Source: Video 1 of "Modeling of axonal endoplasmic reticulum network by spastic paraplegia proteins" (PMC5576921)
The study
The authors ask how the ER in axons is organised, and test the role of reticulon and REEP proteins, ER membrane proteins related to human hereditary spastic paraplegia genes. They compare wild-type and mutant third-instar larvae.

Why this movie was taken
It is the wild-type (WT, ReepA+) example of a FRAP (fluorescence recovery after photobleaching) test. CG9186::GFP, a lipase fusion used as an ER marker, is expressed with m12-GAL4 in two closely apposed motor axons of a dissected larva in calcium-free HL3 saline. There is one greyscale panel; brighter means more GFP. A 12 × 4 µm region is bleached at full 488 nm laser power; a rectangle marks it in the bleaching frame. Confocal, single focal plane. The caption gives 2 s of pre-bleach images, then 200 s after bleaching at one frame every 5 s; the last frame reads 200.0 s. Scale bar 10 µm. Which end is nearer the cell body is not stated.

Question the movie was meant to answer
What happens to the marker's fluorescence in and around the bleached region over time, and do labelled features move or change?

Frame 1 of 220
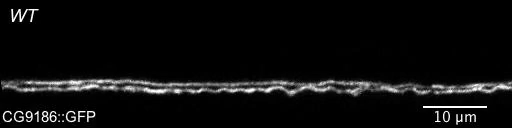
Two larval motor axons run side by side here, each carrying ER along its length. Axonal ER is generally thought to be a network of narrow tubules that stores calcium, handles lipids and extends far from the cell body. Reticulon and REEP proteins insert hairpins into the membrane and help curve it into tubules, and this larva has normal ReepA. CG9186::GFP marks the ER. In other cells this lipase sits on ER membrane and can also move onto lipid droplets, so the signal probably reports mainly membrane-associated protein.

The system is at its unbleached baseline: both axons carry marker along the visible stretch, with no long dark segment. The one sharp dip is a cleft about 1 µm long in the wavier axon, toward one end of the view, where the label is faint but not absent. Elsewhere the label is uneven, with brighter stretches a micron or so long joined by dimmer ones, most obviously in the brighter, wavier axon. These could be denser tubules, small sheets or more marker per membrane; confocal imaging cannot separate tubules this thin, and bends out of the focal plane could also dim the signal.

Continuous label suggests continuous ER but does not prove it, since closely spaced separate pieces would look the same. Bleaching 12 µm tests this: if the membrane is connected and the marker mobile, unbleached protein should spread in from both flanks. Poor recovery could mean broken continuity or an immobile marker.

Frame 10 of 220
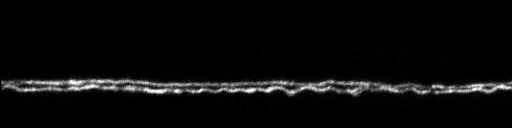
The ER in both axons holds its arrangement over this short interval, with no bleached gap yet. The same micron-scale bright stretches and dimmer links keep their places along each axon, and the small differences in brightness within them are no larger than expected from noise between scans. The uneven label therefore reflects structures that persist at least this long, rather than a stream of fast-moving carriers, though slow movement would not show yet.

A steady pattern does not mean the CG9186::GFP molecules are still. Proteins could be diffusing quickly through stable membrane, with arrivals balancing departures, and only bleaching can reveal that exchange. The axons also stay in place, probably helped by the calcium-free saline, which blocks calcium-dependent transmitter release and so limits muscle contraction. There is no obvious overall dimming from imaging, so this remains a sound baseline for the bleach.

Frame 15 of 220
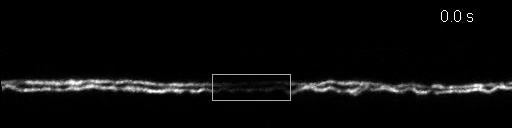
The laser has destroyed most of the GFP fluorescence across 12 µm of both axons, so the ER there now carries mostly dark CG9186::GFP. The membrane itself probably remains: a signal of roughly an eighth of the starting level still traces both axons, and its weak peaks in the wavier axon sit close to where the brighter stretches were before. That fits a similar fraction of GFP being bleached everywhere, leaving a dim copy of the old pattern, rather than ER being cut or cleared. Physical damage too small to resolve cannot be excluded.

The ER more than about 3 µm outside the region keeps most of its brightness and its arrangement. Closer in, the label is already down by about a fifth and grades into the dark segment over 2-3 µm. Stray bleaching light could do this, and so could some marker crossing the borders during the pulse. The two axons now hold bright protein on both sides of a dark segment. Any refilling should come along each axon, because separate cells do not share ER.

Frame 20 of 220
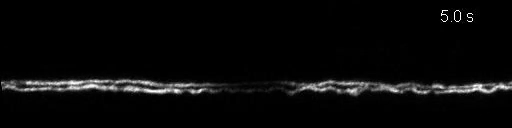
Unbleached CG9186::GFP has begun to enter the dark segment along the ER of both axons. After 5 s the gain is small, only several percent of the starting signal, and lies within about 2-3 µm of the borders. It shows at both ends of the segment, with no end clearly ahead. The middle remains about as dim as just after the bleach, with its weak peaks still in place.

Refilling from the edges inward is what lateral movement through connected membrane would produce. GFP regaining fluorescence by itself, or new protein arriving from the cytosol, should brighten the whole segment more evenly. The distance suggests a diffusion coefficient of a few tenths of a µm²/s, plausible for an ER membrane protein, but this is a rough guess from one time point. No discrete bright packets are seen crossing the gap, so vesicle transport is not needed to explain the gain. Continuity is so far supported only near the borders, because the centre has not yet been tested.

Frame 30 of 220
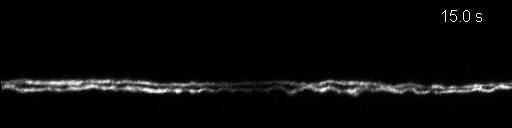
Unbleached CG9186::GFP keeps spreading inward, and the two axons now differ. In the wavier axon the slopes reach roughly 3-4 µm in from both ends, while its middle has hardly gained. The straighter axon is ahead: its whole segment, middle included, has risen from about an eighth to over a quarter of its starting signal.

Diffusion predicts a lagging centre, because distance grows with the square root of time and the middle is 6 µm from either edge. The wavier axon fits the few tenths of a µm²/s guessed earlier. An early rise across the middle of the straighter axon needs faster spread, perhaps because its ER offers a more direct or better connected path, although a single dim scan is noisy. Entry from both sides in the wavier axon argues against one-way transport as its main supply.

The returning label retraces the wavy path and weak peaks already there, so marker is probably repopulating ER that survived the bleach rather than building new ER. Flanking bright stretches flicker in detail but mostly hold their places, and no bright packet crosses the gap. In the straighter axon connected ER now seems likely to reach the centre; in the wavier one the centre is still untested.

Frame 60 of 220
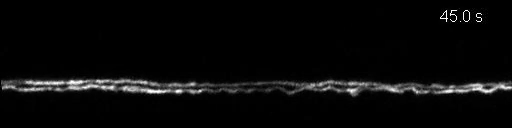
Unbleached CG9186::GFP has now reached the middle of the dark segment in both axons, so ER connected to the flanks extends at least close to the centre from each side. The straighter axon is well ahead: it has regained a little under half of its starting signal, almost evenly along the segment. The wavier axon has about a quarter at its middle and more toward its ends, most at the end away from its V-shaped bend, which sits at the other border of the bleach. A continuous dim line now crosses the segment in each axon. If diffusion alone supplies it, the marker spreads roughly three times faster along the straighter axon. A single break near the centre is not strictly excluded, because filling from both ends would look much the same.

In the wavier axon, the stretch 1-6 µm beyond the V-bend has faded progressively to little more than half its earlier brightness. Bright marker leaving in exchange for bleached protein should dim the nearest part, but loss this strong 5 µm out is more than slow diffusion predicts, so local ER rearrangement or a small focus shift may contribute. A wedge-shaped bright patch farther along changes its outline slightly but stays in place. No discrete carrier visibly crosses the segment.

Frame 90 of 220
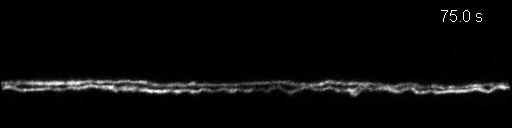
CG9186::GFP continues to enter the bleached ER of both axons. Between 45 and 75 s the straighter axon rises from about 45% to 54% of its starting signal along the segment, and the wavier axon from about 31% to 38%. A slow phase is expected if diffusion supplies the marker: with a few tenths of a µm²/s, the centre of the wavier axon should regain about a further tenth of its lost signal, which is close to what it gains. The shortfall therefore does not yet show that some marker is immobile.

The wavier axon fills lopsidedly. The third away from the V-bend reaches nearly 60%, while the third beside the V-bend stays near 27%, and the flank just beyond it is itself dimmed to less than half. Poor supply past the bend, a constriction there, or that stretch slipping out of focus could explain this.

Most of the arrangement persists: bends, the wedge-shaped patch and, farther out, the small opening where the two axons part, apart from a slight shift of the preparation. One detail changes: the narrow cleft in the wavier axon, far beyond the V-bend, partly fills, so local ER can shift or extend within a minute. No bright carrier visibly crosses the segment.

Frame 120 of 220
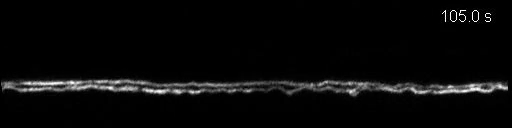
Labelled ER advances into the bleached segment of the straighter axon. From about 75 to 95 s marker builds up just outside the border away from the V-bend. By 105 s a brighter front has moved about 3 µm inside it, and the first third of that axon's segment jumps from about 54% to 88% of its starting signal. Diffusion should slow with time as the gradient flattens, so a late, one-sided jump needs something more. Bulk sliding or extension of ER membrane along the axon would do it, perhaps driven by microtubule motors, although nothing here reports motors. A focus shift is less likely, because it should brighten a stretch in place rather than advance from one border.

The wavier axon behaves differently. Its segment gains little, from about 38% to 41%, which slow diffusion alone could give, and the third beside its V-bend stays near 27%. An immobile fraction or restricted passage remains possible there. The contrast within one field suggests that the two axons' ER moves independently.

Elsewhere the network holds its form. An elongated bright stretch of the wavier axon outside the bleach flickers in outline but neither travels nor breaks up, so it probably reflects locally more membrane or marker retention rather than a carrier in transit.

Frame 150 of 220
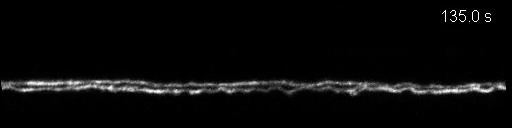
The front of labelled ER pushes on through the straighter axon's bleached segment. It has crossed about 7 µm from the border by 125 s, at roughly 0.2 µm/s, and then ends in a bright tip just past the middle. Behind it the straighter axon is back at about its starting brightness, while beyond it, toward the V-bend, that axon remains near 55%. A steady pace and a sharp leading edge fit ER membrane sliding or growing along the axon better than diffusion, which would leave a smooth, slowing slope. The ER 2-6 µm outside that border has been left dimmer than at the start, as if some label had moved inward, though earlier exchange could also have dimmed it. This is no small vesicle: a stretch several micrometres long fills continuously.

The wavier axon still refills slowly, from about 41% to 46%. The gain lies in the third away from the V-bend; the third beside it stays near 29%, and its middle near 40%. Bright ER in the neighbouring axon may add a little to the apparent gain.

Far from the bleach, the opening between the axons persists, and its rim brightens and dims from scan to scan without a lasting trend. The whole pattern slides slightly along the axis together, which points to drift of the preparation and is far too small to explain the front.

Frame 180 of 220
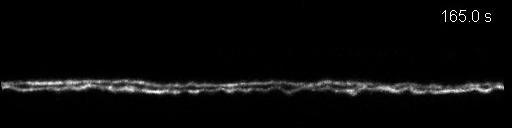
The labelled ER that entered the straighter axon now stays in place, and its bright tip softens. The first two thirds of that axon's segment hold near their starting brightness, while the ER beyond the old tip, toward the V-bend, gains a little, from about 56% to 65%. The sharp step has become a gentler slope, as expected if marker diffuses onward from membrane that has stopped advancing. Taken together, the two segments show no clear net gain between 135 and 165 s. The wavier axon stays near 47%, weakest in the third beside its V-bend, at about 31%.

Far from the bleach, on the side from which the front came, the straighter axon's long bright stretch becomes dimmer and grainier after about 140 s, unevenly from scan to scan. It lies over 20 µm away, too far for diffusion into the segment to drain it. Imaging bleaching should affect all the ER, yet the axons far out on the opposite side keep their brightness, so a local focus change or ER rearrangement is more likely.

The V-bend, wedge-shaped patch and opening between the axons persist, and no separate labelled packet is seen crossing the segment.

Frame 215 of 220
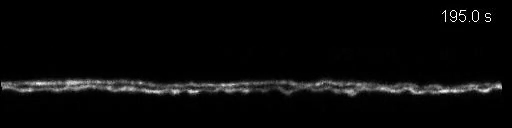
The bleached ER in both axons shows no clear net gain of CG9186::GFP between 165 and 195 s, but the two end in different states. The straighter axon has about its starting brightness over the two thirds away from the V-bend and about 60% in the last third. The wavier axon averages about 45%, with about 65% at its better filled end, 43% at the middle and under a third beside the V-bend. Slow diffusion would leave the wavier axon's centre only about half recovered by now, so its middle needs no immobile marker. The flat, low signal beside the V-bend is harder to explain that way, and restricted passage or a bend out of focus are possible.

Near the V-bend end, a brighter patch of the straighter axon appears at about 175 s and seems to shift outward by 1-2 µm before fading into its surroundings. This could be local ER movement, but it is near the limit of scan noise.

Outside the bleach, the wavier axon's elongated bright stretch dims gradually without moving, and much of the straighter axon weakens and looks grainier, which fits imaging bleaching or a slow focus change. Overall the ER keeps its layout over micrometres. A single break near the centre of the wavier axon cannot be excluded, and individual tubules are not resolved.

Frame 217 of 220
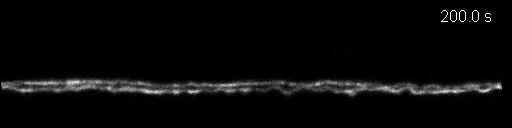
The ER in both axons shows no meaningful change over these last 5 s. Diffusion at a few tenths of a µm²/s should return under one percent of the lost CG9186::GFP to the middle of the wavier axon in that time, too little to see. The straighter axon keeps its refilled stretch, and the wavier axon remains weak beside its V-shaped bend, at the border of the bleach.

Outside the bleach, the wavier axon's elongated bright stretch and neighbouring patches hold their positions. A compact spot in the straighter axon now looks like a short streak. A small ER rearrangement could do this, but so could noise or a slight focus change, and a single scan cannot distinguish them.

The movie therefore ends with two outcomes in neighbouring axons: one segment largely refilled, mostly by a late one-sided advance of labelled ER on top of earlier spread, and one only partly refilled by slow spread. Whether the remaining deficit in the wavier axon reflects slow diffusion, restricted passage or immobile marker needs recovery curves from many axons, corrected for focus and imaging bleaching.

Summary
Two larval motor axons carry ER along their visible length, and its membrane gives CG9186::GFP a path to move along the axon. Before bleaching, the label forms uneven lines with lasting micron-scale bright stretches. The laser leaves both axons with mostly dark protein over 12 µm, although faint traces suggest the membrane survives. By 5 s, a little unbleached marker has entered at both ends. By 15 s the straighter axon is gaining even at its middle, while the wavier axon fills only near its ends; by 45 s marker has reached the middle of both. Spread up to 75 s fits diffusion, roughly three times faster along the straighter axon. Then, from about 95 to 125 s, a front of labelled ER advances about 7 µm into the straighter axon's segment from the end away from the V-bend, at roughly 0.2 µm/s, and restores two thirds of it to about its starting brightness. It stops there, and net gain is flat from 135 s. The wavier axon ends near 45%, under a third beside its V-bend. Bends, a wedge-shaped patch and the opening between the axons persist. The system therefore behaves like a lasting membrane path through which proteins spread slowly, and within which stretches of ER probably move.

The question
Largely answered. Fluorescence returns along existing ER (5 s, frame 20; 15 s, frame 30; 45 s, frame 60; 75 s, frame 90), keeps rising as the front crosses the straighter axon (105 s, frame 120; 135 s, frame 150), then changes little (165-200 s, frames 180-217). Over both axons the segment goes from about 15% just after bleaching to 45% at 75 s, 55% at 105 s and 66% at 135-200 s of its starting signal, uncorrected for imaging bleaching. This supports connected ER over micrometres and a mobile marker. A single break near the centre of the wavier axon is not excluded. Features do mostly keep their places, but not all: the front advances in the straighter axon, a narrow cleft in the wavier axon partly fills between 45 and 75 s, and the wavier axon's flank beyond the V-bend fades to less than half. No small labelled packet clearly crosses the segment, though 5 s sampling could miss brief movements.

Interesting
1. Labelled ER advances into one axon late and from one side (95-125 s, frames 110-140). Sliding or extension of ER membrane is the likeliest cause, because diffusion would slow and smooth rather than jump, and a focus change should not travel. Moderate confidence, from one axon. Moving lengths of ER are also reported in the mutant axons of the same study. Imaging many axons faster, in three dimensions and with known cell-body direction, with and without microtubule disruption, would test it.

2. The wavier axon refills less than its neighbour, and hardly at all beside the V-bend, where the flank outside the bleach also fades. Its ER path may be longer, narrower or restricted at the bend, or the bend may leave the focal plane. Confidence in the difference is high, in the cause low. Three-dimensional imaging with a plasma-membrane marker, and per-axon recovery curves, would separate these.

3. Many bright stretches persist while marker moves. They may be sites with more ER membrane or greater protein retention. Persistence is clear, but the cause is uncertain. Super-resolution or electron microscopy, plus a second ER membrane marker and a luminal marker, could separate these options.

